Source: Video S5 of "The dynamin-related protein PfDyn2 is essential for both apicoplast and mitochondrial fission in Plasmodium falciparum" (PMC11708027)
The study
The authors put PfDyn2 in the malaria parasite P. falciparum under the control of a small molecule, anhydrotetracycline (aTc): the protein is made with aTc and depleted without it. They film parasites dividing inside human red blood cells and ask what PfDyn2 does in this process.

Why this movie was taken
It is the PfDyn2-sufficient (+aTc) control, to be compared with a depleted parasite in another movie. The line is PfDyn2-3HAapt-PfCINCH-mNeonGreen. Green is PfCINCH, a protein of the basal complex, a ring at the posterior end of each forming daughter cell (merozoite). Magenta is MitoTracker Deep Red (10 nM), labelling mitochondria. Panels appear to be, left to right, merge, green alone, magenta alone. It is a 3D rendering of live AiryScan confocal imaging of late-stage parasites (schizonts); stacks were taken every 20 min over up to 13 h. The file has more frames than time points, so frames are not equal to 20 min steps. Scale bar probably 1 µm, as in the matching figure.

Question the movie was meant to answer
How do the basal complexes and the mitochondria change in shape and position over time when PfDyn2 is present?

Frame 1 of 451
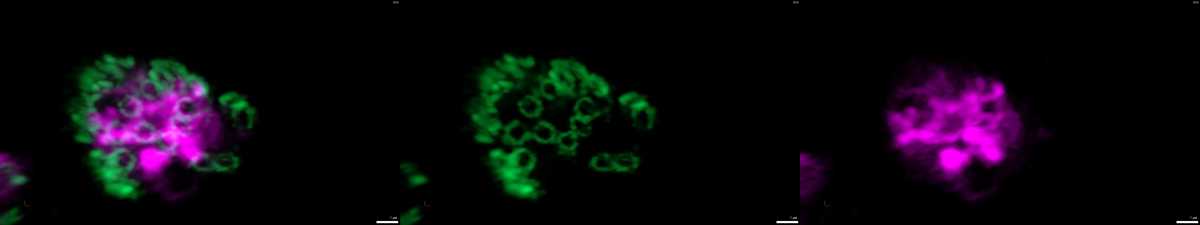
This schizont is partway through segmentation, the step in which one multinucleate parasite inside a red blood cell is cut into many merozoites at once. Each daughter is built beneath its own inner membrane complex, with a basal complex at the growing edge. From other work, this ring starts small near the apical end, widens as it moves rearward, then narrows as the daughter closes off. Each merozoite must also receive a mitochondrion and an apicoplast. The parasite's single mitochondrion branches during schizogony and divides only late, so its fission must be coordinated with ring closure. Dynamins constrict membranes, making PfDyn2 a candidate for that cut; here it is present, so this is the reference sequence.

PfCINCH marks many separate basal complexes, seen as open rings face-on and short bars edge-on around the periphery. Many are roughly 1 µm across if the scale bar is 1 µm, so these daughters are well past initiation but still open behind. MitoTracker, which accumulates in energized mitochondria, shows a lobed, apparently connected mass among and beneath the rings, consistent with a branched mitochondrion not yet parcelled out, although resolution could hide small gaps. A few rings lie to one side with little mitochondrial signal; whether they belong to this schizont is unclear.

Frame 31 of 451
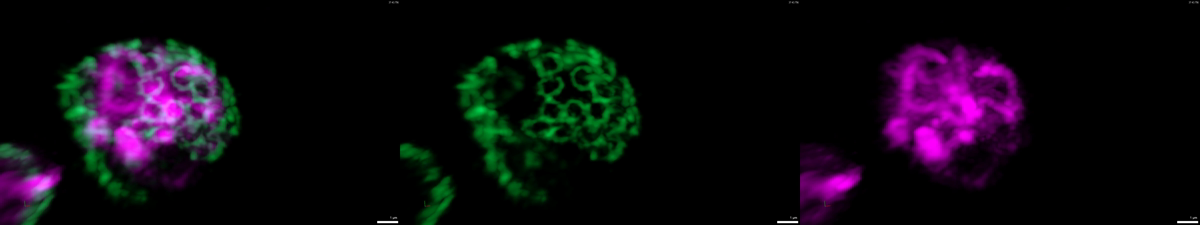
The mitochondrion is being reshaped while the daughters stay open: this is still network remodelling, before any clear parcelling. The dense, lobed MitoTracker mass has opened into curved tubules that loop and reach toward the cell edge, while a few bright nodes persist. Most tubules still appear to meet centrally, so I see no convincing fission. The arms probably extend toward individual daughters, one branch each, but no branch can yet be traced into a particular ring.

PfCINCH rings now form a tightly packed sheet on the near face and a nearly continuous rim of edge-on bars. They keep open centres and show no consistent narrowing, so contraction has not clearly begun. Their apparent increase need not mean new daughters; the schizont may have rolled between stacks, which could also account for some of the mitochondrial change. The outlying rings I questioned earlier now fit within this schizont's outline, so they probably belong to it.

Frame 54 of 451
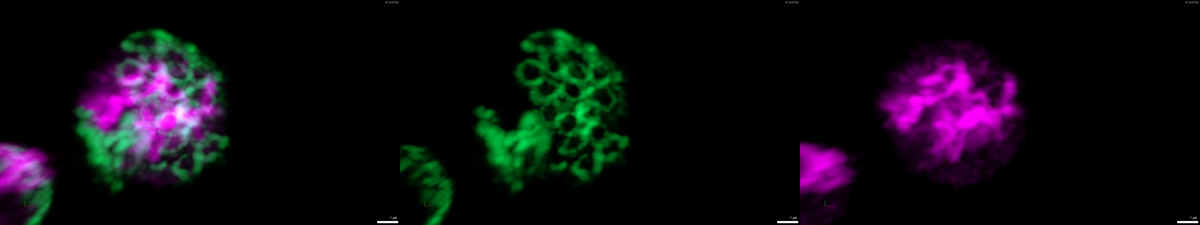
Segmentation is still in its expansion phase: the daughters' basal openings are widening while the mitochondrion rearranges behind them as a branched network. Over two new stacks, probably about 40 min, the clearest face-on PfCINCH rings measure about 1 µm rim to rim, up from 0.8–0.9 µm in the first stack. That slow growth fits basal complexes still being built outward as the daughters advance, which from other work continues until about 46 h after invasion (PMC11175456). The similar diameters of neighbouring rings suggest that the daughters are advancing nearly in step.

MitoTracker shows the earlier broad loops replaced by thick, stubby branches that still converge centrally. Some rings overlie bright branches while others have dark centres, so I cannot tell whether every daughter has received one. The loops at frame 31 were therefore probably passing conformations, or views of the network, rather than stable arms committed to daughters.

The gap and crowded PfCINCH patch at one side probably reflect cell rotation and movement during the stack, as streaks also crossed the neighbouring schizont, rather than ring loss or fusion.

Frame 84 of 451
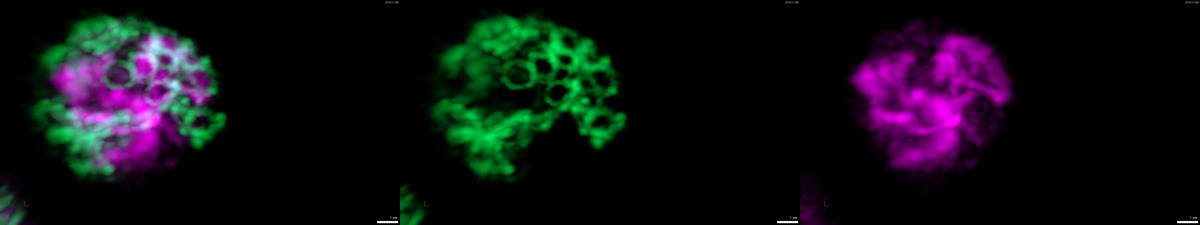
The basal openings keep widening and the mitochondrion keeps remodelling as one apparently joined network, so neither ring closure nor mitochondrial division is evident across two more stacks, probably about 40 min. MitoTracker first shows curved tubules, including a large loop near the edge, meeting at bright central nodes. It then shows broader, thicker arms that still run together. Such quick swings in shape fit a flexible network being repositioned, though rolling of the schizont and blur from movement contribute.

Most readable PfCINCH rings keep open centres and are now roughly 1–1.2 µm rim to rim, with one near 1.3 µm. These daughters are therefore still in the expansion phase, and the spread in size suggests some run slightly ahead of others, although tilt makes some rings look smaller. The widest ring lies over a gap in the mitochondrial signal, so an open ring does not necessarily have a branch in its opening. The PfCINCH-free area on the near face probably reflects rotation rather than ring disassembly.

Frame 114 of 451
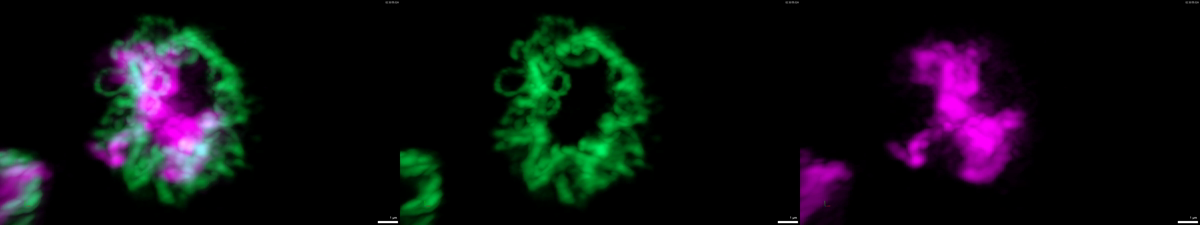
The daughters' basal openings reach their widest so far while the mitochondrion gathers from a spread network into a thicker, central trunk. Over two new stacks, probably about 40 min, the best face-on PfCINCH rings measure about 1.2–1.35 µm rim to rim, roughly half as wide again as in the first stack, so expansion is continuing and contraction has not begun. MitoTracker first shows knobbed branches radiating from a bright middle, one reaching into a sector with little PfCINCH. It then shows a bent trunk with a few stout arms, still apparently joined; one side arm hangs on by a narrow neck, which is not evidence of fission. Retraction of branches is plausible, but the schizont has clearly turned, so some arms may be hidden.

PfCINCH first packs the near face again, supporting rotation rather than ring loss as the cause of the earlier bare area. The basal complexes then surround a central space only partly filled by mitochondrion, perhaps the future residual body with the food vacuole. One wide ring at the edge looks empty, whereas two smaller rings overlie bright mitochondrion, possibly branches entering daughters. That size difference alone does not show contraction.

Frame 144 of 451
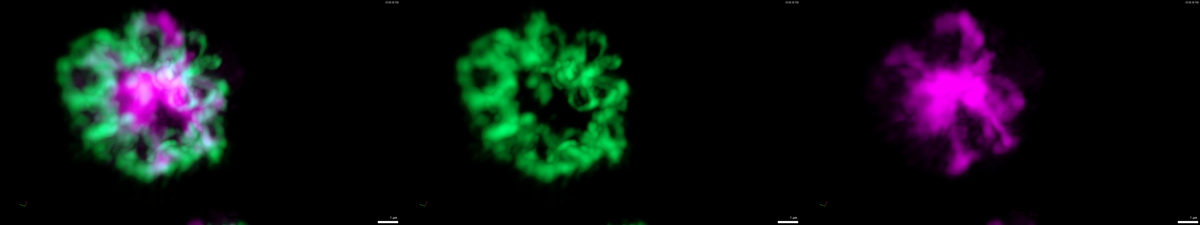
The mitochondrion is arranging itself as a hub with spokes, one way a single organelle can offer a branch to many daughters. Over two new stacks, probably about 40 min, MitoTracker first shows a knobbly mass with many short tubules, then a bright centre with several arms running outward between the basal complexes. In other work, the still-branched mitochondrion reaches up into the forming buds by mid-segmentation and is divided only in fully segmented merozoites (PMC7302870), so these arms may be the start of that step, although earlier radial views did not last. The rendered view also rotates here, so part of the apparent turning is not the schizont's. The thick trunk at frame 114 was probably a passing shape or orientation, not lasting retraction.

In the first stack, dim pieces lay beyond the PfCINCH rings, apparently detached. They could be branch tips inside daughters, joined by links too thin or deep to see; they do not establish fission.

PfCINCH still forms open rings around the hub. Several remain wide with dark centres, so coordinated contraction is not evident.

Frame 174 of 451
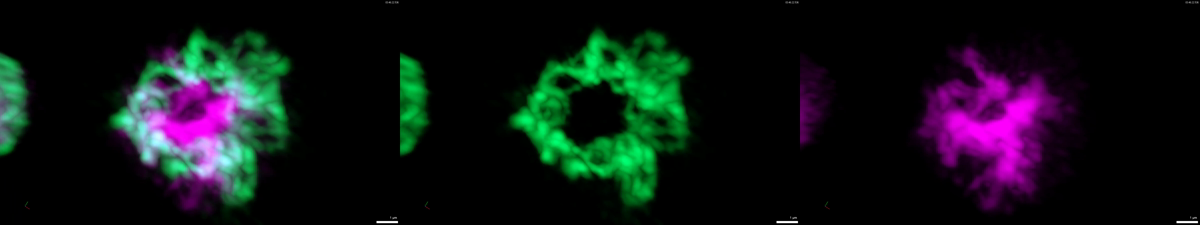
The mitochondrion keeps its hub-and-spoke layout, and the hub now looks like a collar around the schizont's centre rather than a solid mass. Over two new stacks, probably about 40 min, MitoTracker first shows a bright node with knobbed branches, where a fan of elongated PfCINCH loops converges. It then shows a thick, partly closed ring around a dim core, with arms running out beneath and between the basal complexes. The core, also free of PfCINCH, is probably the food vacuole or future residual body, but neither is labelled. The loops are probably open rings seen obliquely, with their basal ends facing the hub, an arrangement that would let branches enter the daughters.

Arms extending past the rings can mostly be followed back to the collar, which favours my earlier reading of outlying pieces as linked tips rather than fission products. The readable rings are still up to about 1.4 µm across, so coordinated contraction is not evident. Much of the apparent turn is the rendered view rotating roughly in its own plane, which would not expose a hidden collar. The change between stacks must be the schizont itself, either rolling or rearranging its mitochondrion.

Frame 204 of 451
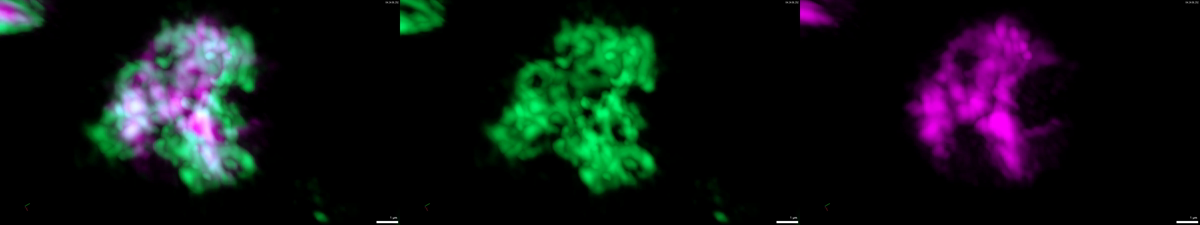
The collar-like hub gives way to slender fingers and then to a thick, branched arch, still with no clear mitochondrial fission. Two new stacks appear, probably about 40 min. Before them, the collar stack is only turned as a rendered view; its side arm stays attached, so that arm is a real branch, but the turn does not show that the collar lasted. In the first new stack, MitoTracker shows slender fingers projecting from the bright hub, some past the PfCINCH rings, as expected if branches reach into open daughters. In the second it shows stout, knobbed lobes joined in an arch, with a faint strand crossing the bare side. This strand could be a thinning link, but out-of-focus signal would look similar.

The basal complexes now crowd the near face, and several have small dark centres, well under 1 µm. This could be the first narrowing, but other rings remain open and tilt also shrinks an opening, so contraction is not established.

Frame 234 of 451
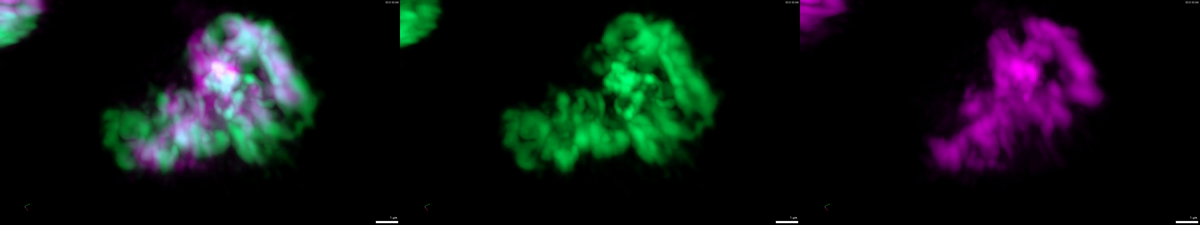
The mitochondrion still holds together while its branches reach past the basal complexes, so the daughters remain uncut through two new stacks, probably about 40 min. MitoTracker first shows a bright hub with a broad arm that tapers to a fine tip in a gap between groups of PfCINCH rings, and a second thin tip beyond the rim. Such tips could be branches entering daughters, but this broad arm lies between ring groups, so it may instead be network exposed by rotation. The organelle then appears as a long trunk from a bright node, with a stout arm running alongside a band of PfCINCH.

A ring at the edge is still wide and nearly free of mitochondrion, while small, bright PfCINCH loops crowd beside the node in the last stack. These add to the hint of narrowing at frame 204, though tilt and overlap remain alternatives. The schizont now spans nearly 10 µm, more likely smeared by movement during the stack than truly stretched.

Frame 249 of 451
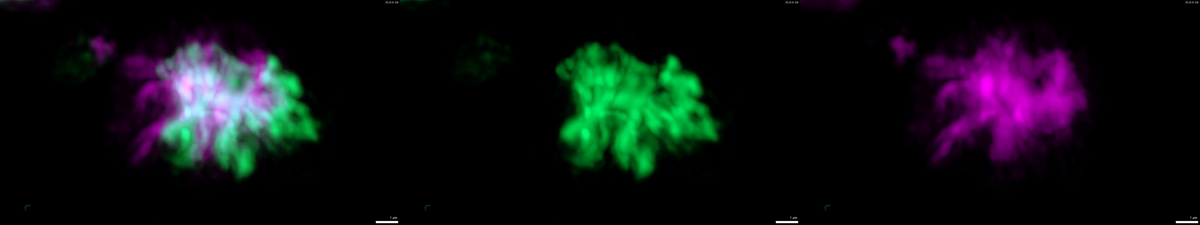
The mitochondrion returns to a hub with radiating branches in the one new stack, probably about 20 min later, so the trunk was another passing shape or view. MitoTracker is brightest centrally, and several slender fingers fan out, clearest on one side, where they run 1–2 µm beyond the PfCINCH signal. Since basal complexes sit at the inner, open ends of daughters, branches that had passed through them would end outside the rings like this. The fingers still trace back to the hub, so fission is not evident.

The schizont is compact again, about 7 µm across, which supports movement rather than true stretching as the cause of its earlier length. PfCINCH now forms streaks and elongated loops, probably rings seen edge-on or smeared, and the small bright loops can no longer be followed; the hint of narrowing is neither confirmed nor excluded. A separate MitoTracker patch with faint PfCINCH probably belongs to a neighbouring parasite, not a released mitochondrial fragment.

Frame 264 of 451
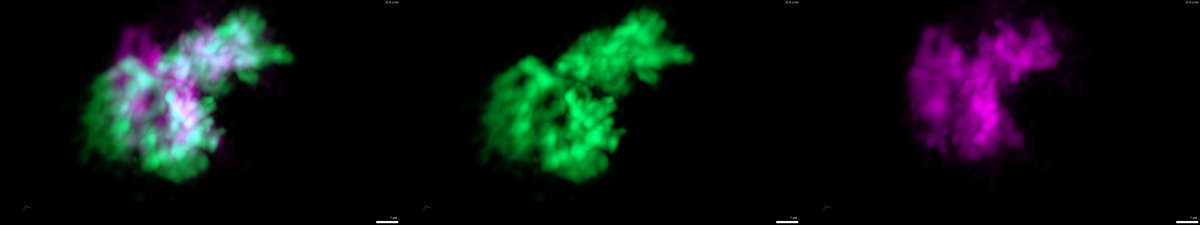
The daughters and mitochondrion give no clear sign of separating across the one new stack, probably about 20 min later. Before it, PfCINCH and MitoTracker turn smoothly together, along with the neighbouring patch, as they would if a single stack were being rotated in the rendering. The slender mitochondrial fingers stay joined to the hub throughout that turn, so they are probably real branches and not chance overlap.

In the new stack, the schizont appears bent into two lobes with a deep notch, spanning about 10 µm. MitoTracker crosses between the lobes and is brightest near their junction, so I see no convincing mitochondrial fission. The cell probably shifted during the stack, as the earlier elongation that reversed suggests, though an overlapping neighbour is possible. Cytoplasmic division or egress is less likely. PfCINCH remains abundant in both lobes, but individual rings are too blurred to judge contraction.

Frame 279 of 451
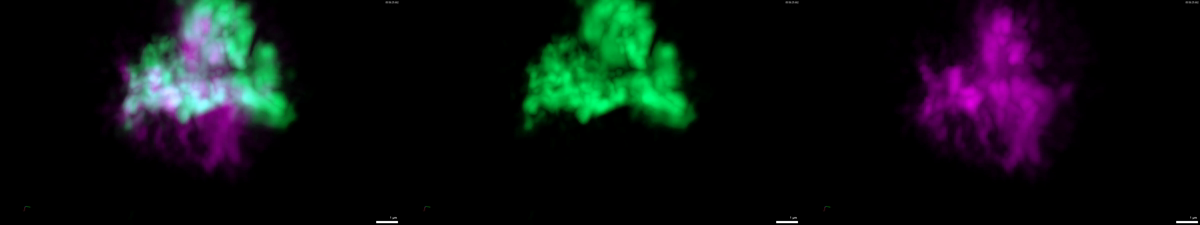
The daughters show no clear step toward closure in the one new stack, probably about 20 min on, and the mitochondrion still looks joined. Before it, both markers only rock one way and back as a rigid whole, so that motion is rendering, not parasite movement. In that older stack, a thin PfCINCH arch about 1 µm wide persists beside the notch, probably one side of a basal complex that is still open. This softens my earlier statement that every ring there was too blurred to judge.

In the new stack, MitoTracker runs from the PfCINCH-rich lobes into a broad area without PfCINCH, ending in several faint tubules. These could be branches reaching past the rings into daughters, but PfCINCH stops along an unusually sharp edge, so movement during the stack or between channels is more likely. The two lobes are now a three-part shape, which argues further against a stable cytoplasmic split. Part of the schizont is out of view, so missing rings do not mean basal complex disassembly.

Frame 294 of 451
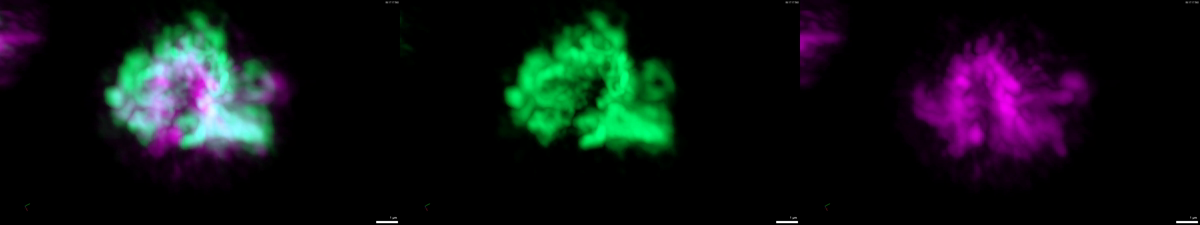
The schizont is back to one compact body about 8 µm across in the one new stack, probably about 20 min later, with its mitochondrion apparently still undivided. The loss of the three-part shape, and of the broad PfCINCH-free area, supports movement during the previous stack over a real split. Until this stack appeared, both markers only turned together as a rendered view.

PfCINCH now surrounds a central space crossed by bright MitoTracker, with arms and fine fingers radiating outward, so the hub-and-spoke layout has returned. At the edge, one basal complex is readable: a thick-walled ring with an opening of roughly 0.4 µm. A hooked mitochondrial arm reaches it and ends in a bright tip just beyond. This is the best candidate so far for a branch entering a particular daughter, although it could pass beside the ring. The small opening could mean narrowing, but blur and tilt also shrink it, and the neighbouring PfCINCH is too smeared to show coordinated contraction.

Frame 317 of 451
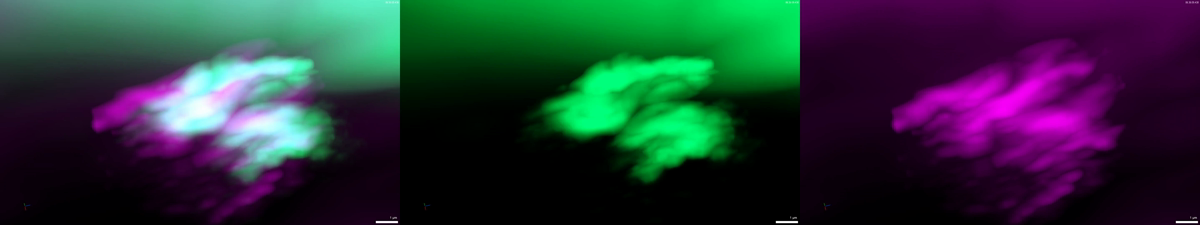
The schizont shows no resolvable step toward daughter closure or mitochondrial division here, because the rendered view tips onto its side and hides the rings. In the stack already on screen, the basal complexes and mitochondrion first turn together, and the open PfCINCH ring noted earlier keeps its dark centre beside the bright mitochondrial tip through the early part of the turn. That persistence means the two are probably close in depth as well, strengthening this as a candidate branch-to-daughter pairing, though it does not show the branch passing through.

One new stack then appears, probably about 20 min later, and continues to turn. Both markers are now parallel streaks, as depth blur would produce side-on, and individual rings are lost. MitoTracker extends past PfCINCH at one end, possibly as branches entering daughters, but blur prevents tracing them or judging fission. The haze that sweeps across is probably neighbouring signal passing close to the viewpoint, not released protein.

The lobed and sharp-edged shapes of the preceding stacks were seen nearly face-on, so they are not side views like this one.

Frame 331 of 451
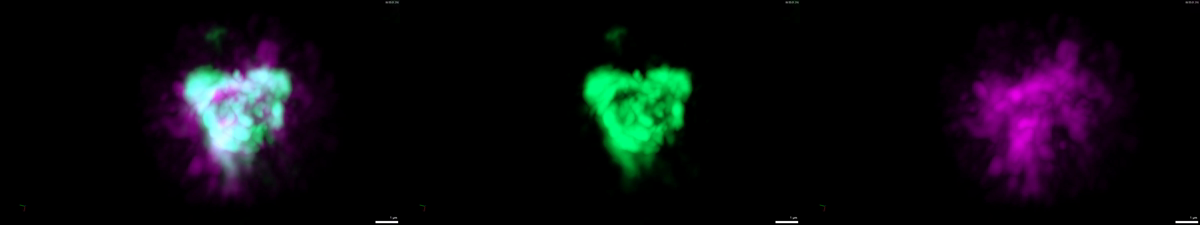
The daughters now show the best sign so far that their basal ends are narrowing and drawing together around the schizont's centre. Both markers first turn as a rigid view, then the pattern changes abruptly, probably one new stack about 20 min later, before the view swings face-on. PfCINCH is then confined to a cluster about 5 µm across, made of small bright pieces around a dark core, with no wide ring readable. MitoTracker still spreads roughly 9 µm, well beyond PfCINCH on most sides. A change of scale would shrink both markers, so the inward shift of PfCINCH is probably real. It fits daughters lying outside their contracting rings, each holding a mitochondrial branch, with the core probably the future residual body.

Depth blur could still hide openings, so full closure is not shown. MitoTracker has become dimmer and patchier outside a bright centre, which could be early parcelling or only weaker, blurred signal; fission remains unproven.

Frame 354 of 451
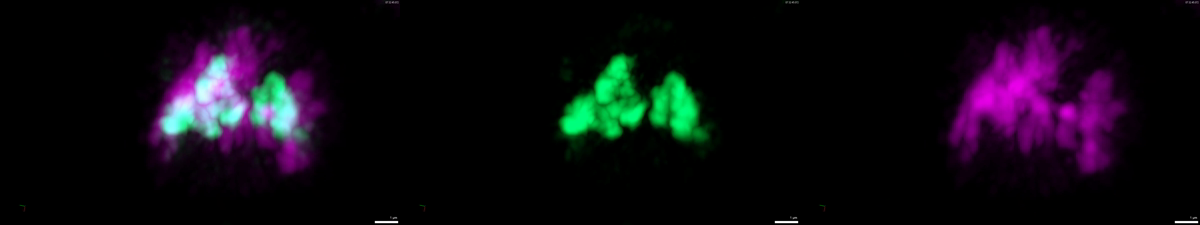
The daughters' basal ends stay clustered near the schizont's centre while mitochondrial branches reach past them, but neither ring closure nor fission is shown across two new stacks, probably about 40 min. In the first, MitoTracker resolves into stout fingers radiating from a bright node and extending 1–2 µm beyond PfCINCH on several sides, as expected if branches already lie inside daughters. Those fingers look continuous with the hub, so the patchiness at frame 331 was probably blur and not early parcelling.

PfCINCH forms compact pieces, and no wide open ring is readable. However, a few bars are still over 1 µm long, possibly open rings seen edge-on, which weakens the case for uniform narrowing.

In the second stack, PfCINCH falls into two groups, and MitoTracker divides between them, with a small bright node in the gap. That node could be a remaining bridge between two sets of branches or a separate piece. A new viewing angle could also open such a gap, so it does not establish a cut.

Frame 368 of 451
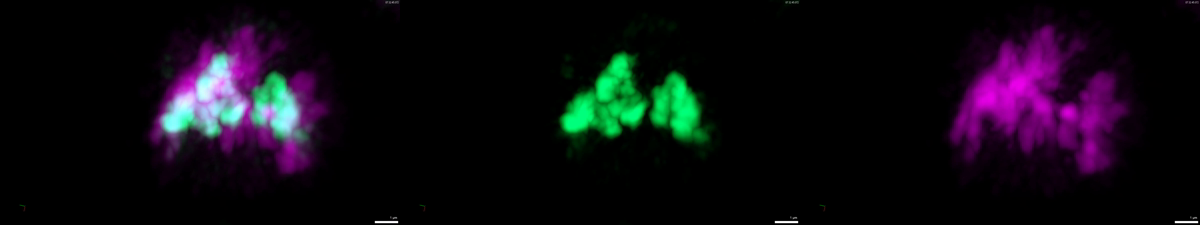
Neither the daughters nor the mitochondrion visibly changes here: every PfCINCH piece and MitoTracker branch keeps its shape and place. This is almost certainly one stack held on screen, so the stillness does not mean that segmentation has paused or that the two-group arrangement is stable.

The held view does allow a closer reading. PfCINCH forms tightly packed, blunt pieces, mostly under 1 µm, with only tiny dark gaps among them and no readable wide opening. This is compatible with narrowed basal complexes crowded together, but the gaps could equally lie between neighbouring rings, and tilted open rings could blur into the same shapes. MitoTracker branches still reach outward past both PfCINCH groups, as expected if they lie inside daughters. The small bright node remains between the two sets of branches, close to both, so it is still unclear whether it bridges them or is already separate.

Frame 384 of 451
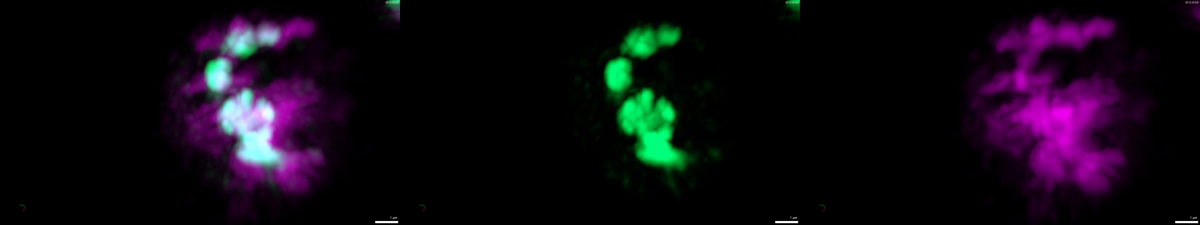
The daughters' basal ends gather into several tight clusters, the strongest sign yet that their rings have narrowed, while the mitochondrion still seems linked across them. There are two new stacks, probably about 40 min; the first is simply held on screen. In it, PfCINCH forms one small and one larger group of blunt pieces. In the second, the groups lie along an arc, and one resolves into a rosette about 2 µm across, with petal-like pieces of roughly 0.5 µm around a MitoTracker-bright centre. Such a rosette fits contracted basal complexes facing a shared mitochondrial hub, though it could also be a tilted, crowded set of rings, and full closure is not shown.

MitoTracker fingers again radiate well past PfCINCH, and a narrow strand joins the smaller group's branches to the hub in both stacks. This favours the earlier small node being a bridge. Small ovals near the smaller group could be branches seen end-on or separate pieces, so fission remains unproven.

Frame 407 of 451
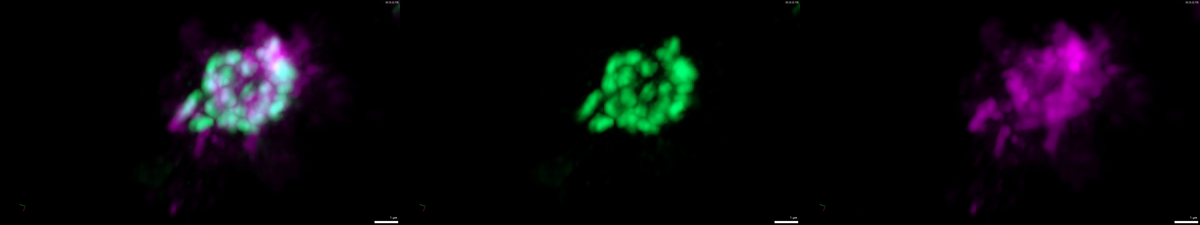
The daughters' basal ends have narrowed to small, separate structures gathered around a common centre, the clearest sign yet of ring contraction. The previous stack is held on screen until an abrupt switch to a new one, probably about 20 min later. PfCINCH then resolves into roughly two dozen compact pieces, mostly 0.4–0.6 µm across, in a cluster about 4 µm wide. Open rings began at 0.8–0.9 µm and widened to about 1.3–1.4 µm, and these pieces are sharp enough that blur alone is unlikely to explain their size. Any remaining opening would be too small to resolve, so full closure is still not shown. The separate PfCINCH groups lasted through at least three stacks with the rendered view unchanged, so they were probably real clusters of daughters that have now drawn together or rolled into line.

MitoTracker still fills much of the cluster and is brightest at one side, so a shared hub may persist. Beside the cluster, short rods about 1 µm long lie near elongated PfCINCH bars, with no visible link for at least one. They could be mitochondria newly separated into daughters, but dim or deep connections could be missed, so fission is suggested rather than established.

